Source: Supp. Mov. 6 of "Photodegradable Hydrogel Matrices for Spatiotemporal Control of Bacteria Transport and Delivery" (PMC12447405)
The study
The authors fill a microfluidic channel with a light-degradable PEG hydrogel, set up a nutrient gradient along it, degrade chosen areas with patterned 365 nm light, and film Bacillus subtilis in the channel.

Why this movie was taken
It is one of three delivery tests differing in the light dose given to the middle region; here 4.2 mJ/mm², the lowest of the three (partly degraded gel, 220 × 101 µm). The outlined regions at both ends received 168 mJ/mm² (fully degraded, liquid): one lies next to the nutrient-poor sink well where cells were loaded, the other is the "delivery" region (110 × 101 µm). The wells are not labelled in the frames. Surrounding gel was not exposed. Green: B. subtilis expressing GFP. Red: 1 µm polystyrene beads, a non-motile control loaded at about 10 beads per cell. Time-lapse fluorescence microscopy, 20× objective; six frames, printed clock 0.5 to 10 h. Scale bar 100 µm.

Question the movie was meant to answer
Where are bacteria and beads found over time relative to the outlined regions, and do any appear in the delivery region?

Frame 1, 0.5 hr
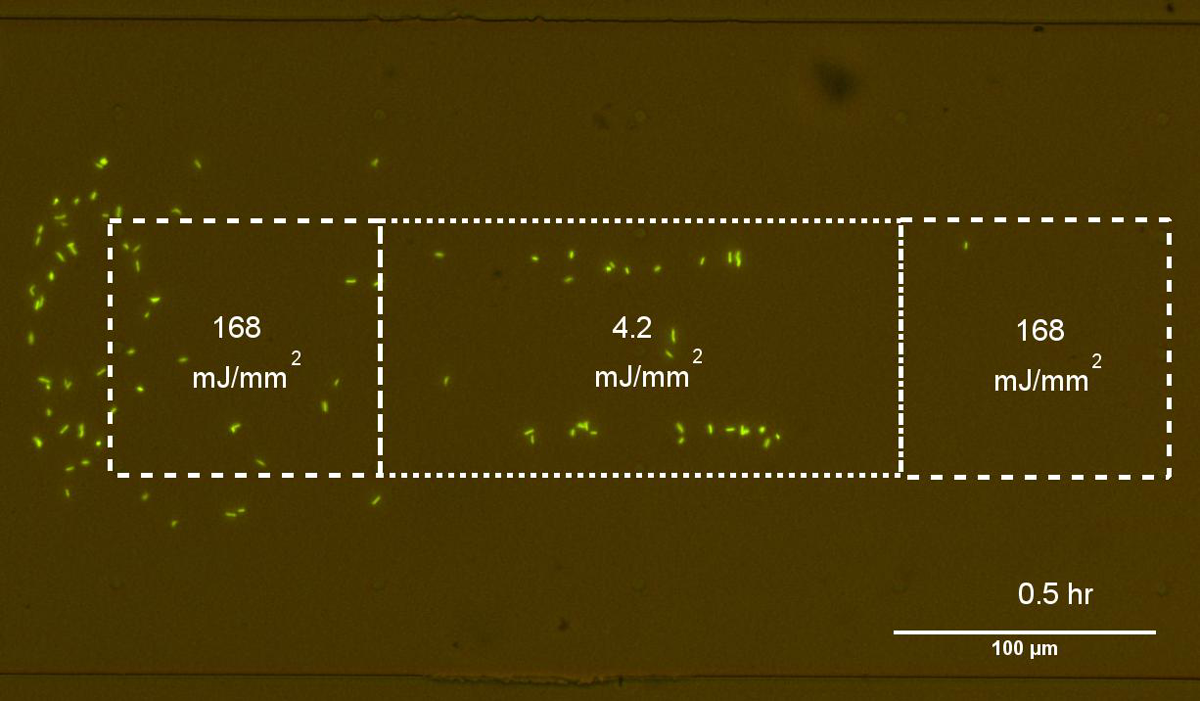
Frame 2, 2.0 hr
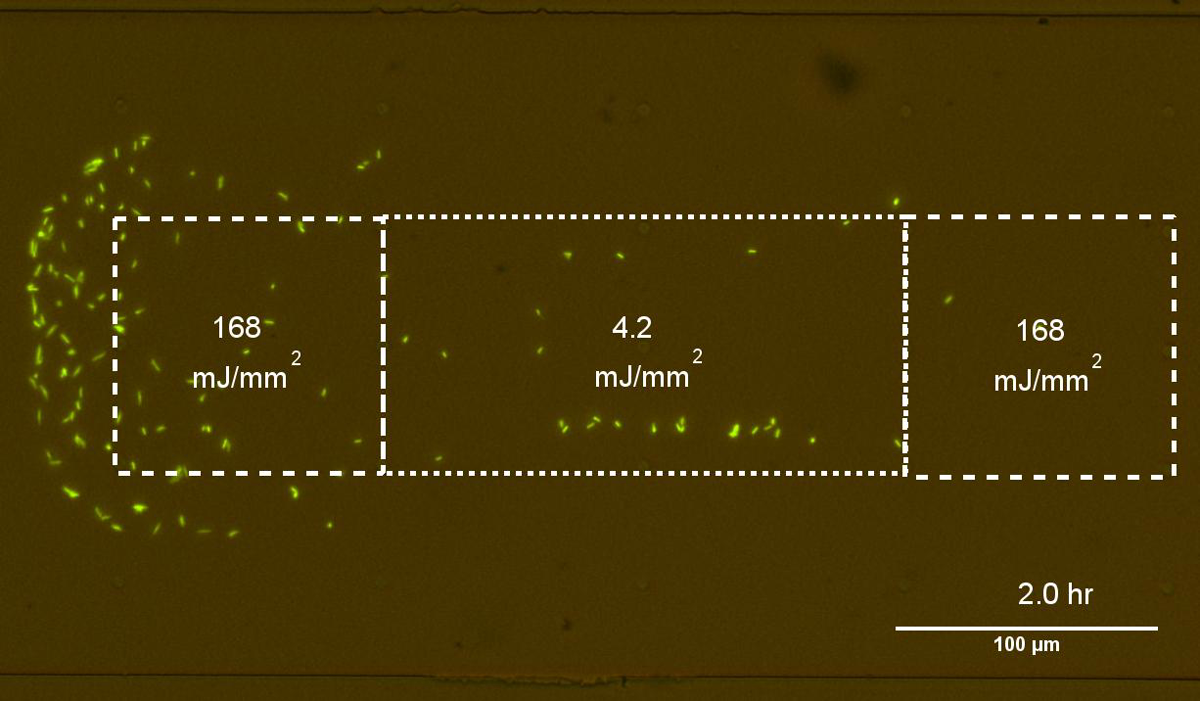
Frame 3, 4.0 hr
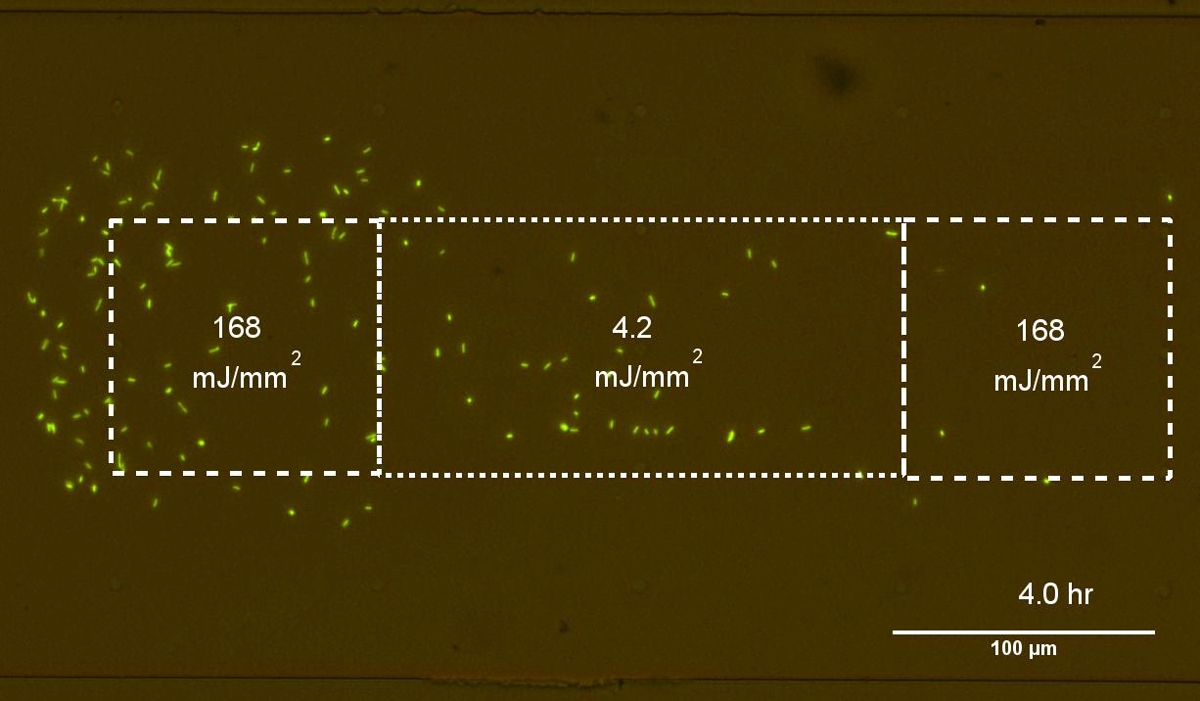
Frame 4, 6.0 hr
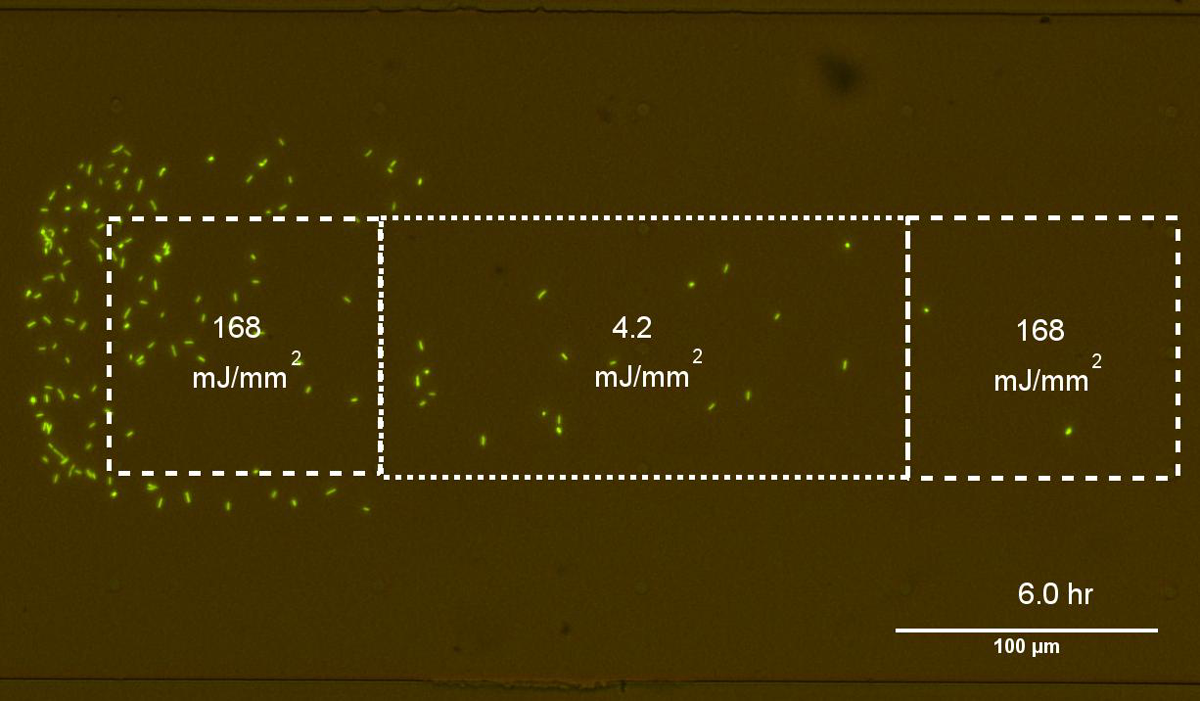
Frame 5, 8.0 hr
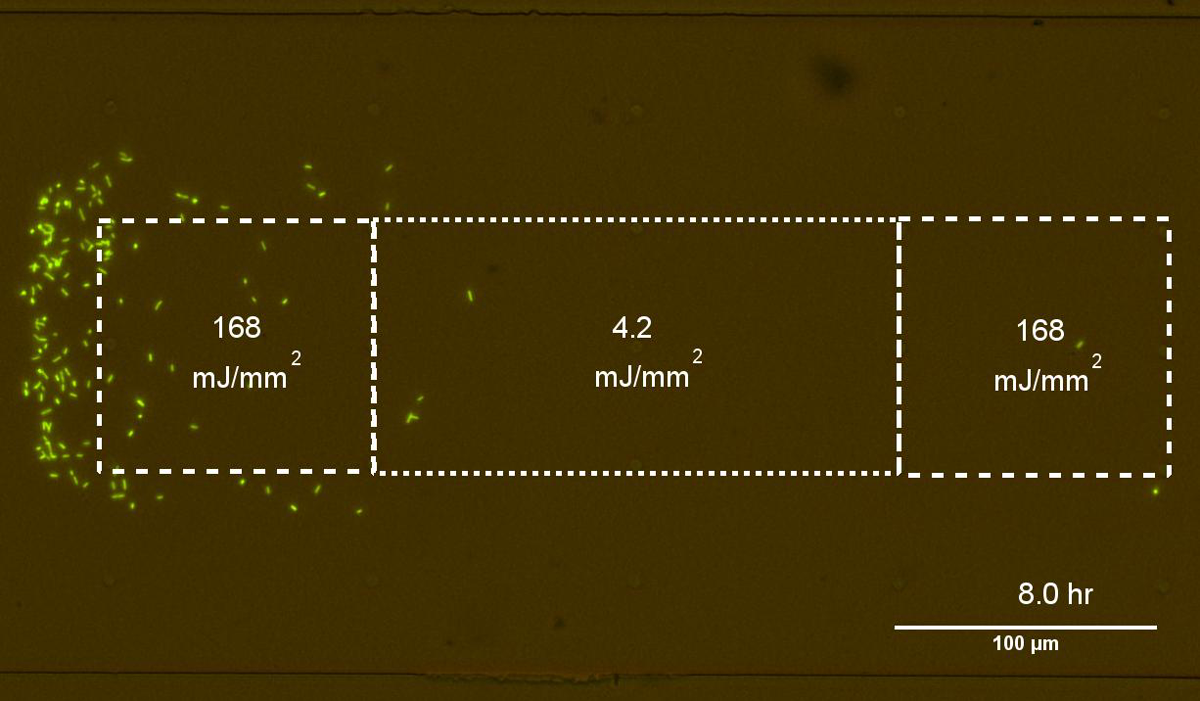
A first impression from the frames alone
Cells fill the half-degraded margin rather than the fully liquid pocket, and by 10 h the band ends sharply at the outline. Seen: at every time except about 4 h, rods are denser in the roughly 30 µm margin outside the outline than inside it. At 8 to 10 h the band fills the margin's width, its inner edge nearly matches the outline, and the pocket is almost empty. Known: swimmers accumulate at walls, and chemotaxis in open liquid should leave a tail of cells decaying away from the wall. Inference: the margin may be a graded, partly cut gel that cells enter easily and leave slowly, so the edge of the light pattern acts as a capture zone. If so, the delivered cells end up just outside the programmed region.

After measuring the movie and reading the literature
Delivered bacteria pile up against the gel wall
Bacteria released into a light-carved pocket gather in a band beyond the drawn outline, probably because the real pocket is about 25 to 30 µm bigger than the outline and the cells crowd against its gel wall on the nutrient side.

What could not be tested comes first: nobody filmed the delivery pocket fast at 8 to 10 h or stained its gel edge, so the cause of the band there is inferred.

What is seen: delivered Bacillus gather outside the drawn delivery box. In 6 of 6 frames the 26 to 30 µm strip beyond it holds more cells per area than the box, 3 to 11 times more until 8 h and 97 cells against 1 at 10 h. Both sister movies agree in 12 of 12 frames.

Two parts of the description fail. The strip is not evenly filled: over 80% of its cells at 8 and 10 h sit in its outer 15 µm. The sharp end at the outline appears in one frame; at 8 h, and in both sister movies at 10 h, cells continue across the line. The line itself moves 3 µm between frames.

Why a strip? The line shows where light was aimed. Cells occupy 134 to 151 µm of a 101 µm wide pattern in the pocket, and 70, 102 and 139 µm in the middle region as dose rises. The paper measures dose-dependent swelling (Fig. 4E), but swelling alone predicts 105 and 121 µm at the two lower doses, more than seen. A dose threshold at a blurred light edge may add; these movies cannot separate the two.

Why the far side? In the fast movie of a cleared pocket against intact gel, cells crowd at the wall, and 115 of 119 tracks just off the wall are not slow. Fig. 3 shows this crowding is absent without a nutrient gradient. Chemotaxis against a wall therefore fits best, at about 75%.

Evidence against a simple liquid wall: 26 of 153 tracks left the near-wall zone within one second, but 21 of those started at its inner limit. None of 31 starting in the outermost 20 px left, and 7 of 27 tracks there were slow. Speed at 20 to 80 px was below the neighbouring zone, though similar to the deep interior. Some sister-movie margins kept more cells in place over 2 h than chance; my test was unreliable. A thin capturing rim, or late immobilisation, may contribute.

The band is visible in Fig. 8B, cropped with the margin included; interface crowding and swelling are both reported. What is left is a reading note: the outlines in these three movies understate the pocket, so counts inside the drawn box would miss most late arrivals in this movie.

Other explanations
1. Graded, half-cut margin that captures cells (first reader). Needs a gel-density profile across the delivery edge and residence times at 8-10 h; neither can be run. For: the permeable edge depends on dose; the stain profile for 168 falls over a finite distance (Fig. 4D); speed falls with gel density (Fig. 7A); in si_002 7 of 27 outermost tracks were slow and 0 of 31 left in 1 s. Against: 115 of 119 tracks at 20-80 px were not slow; cells peak at the outer wall, not across the margin; no repeatable step at the outline. As main cause 18%; as a thin rim adding to crowding about 40%.
2. Late immobilisation or growth in the band. For: dense clumps at 8-10 h; Fig. 5B counts immobilised cells at impermeable interfaces; position matches exceeded the null in some margins: main 4-6 h 0.18 (null 97.5% 0.14), 12.6 movie 4-6 h 0.37 (0.26), 42 movie 6-8 h and 8-10 h 0.20 and 0.19 (highest nulls 0.13 and 0.14). Against: main 8-10 h 0.20 against nulls 0.12-0.17, 12.6 movie within its nulls. The test recovered visible static clumps unreliably, so this is unresolved. Contribution about 35%.
3. Misplaced outline. It moves 3 µm: too small for the margin. Sole cause under 5%; may explain part of the 10 h match.

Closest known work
Nearest: PMC12447405 (source; opened). Same: the band, interface accumulation under a gradient, swelling past the pattern. Left as new: only the count of the margin against the drawn outline (18 of 18 frames in three movies).
PMC6502825 (opened, passages): E. coli intermittently trapped in hydrogel packings; bulk medium, no patterned edge.
PMC10907074 (opened, passages): same lab, patterned light opens a similar PEG membrane to release bacteria; the passages read mention no edge band.
PMC12205082 (abstract only): P. putida trapping in agar; no liquid-gel boundary.
PMC4726332 (abstract only): E. coli chemotaxis through a thin hydrogel layer; different geometry.

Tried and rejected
First registration script returned no output; replaced. Pairwise-link speeds replaced by velocity-predicted tracks: 2068 real against 60 time-shuffled. In si_003 real and shuffled look alike because most cells are static, so it shows only that slow cells are detected (81% of steps slow at 4.2). My first wording, that near-wall cells swim as fast and exchange within a second, was too wide: a check shows exchange mainly near the zone limit. The 2 h persistence test is unresolved. The exponential fit failed in 4 of 6 late frames at least (main 8 h, 12.6 at 10 h, 42 at 8 and 10 h).

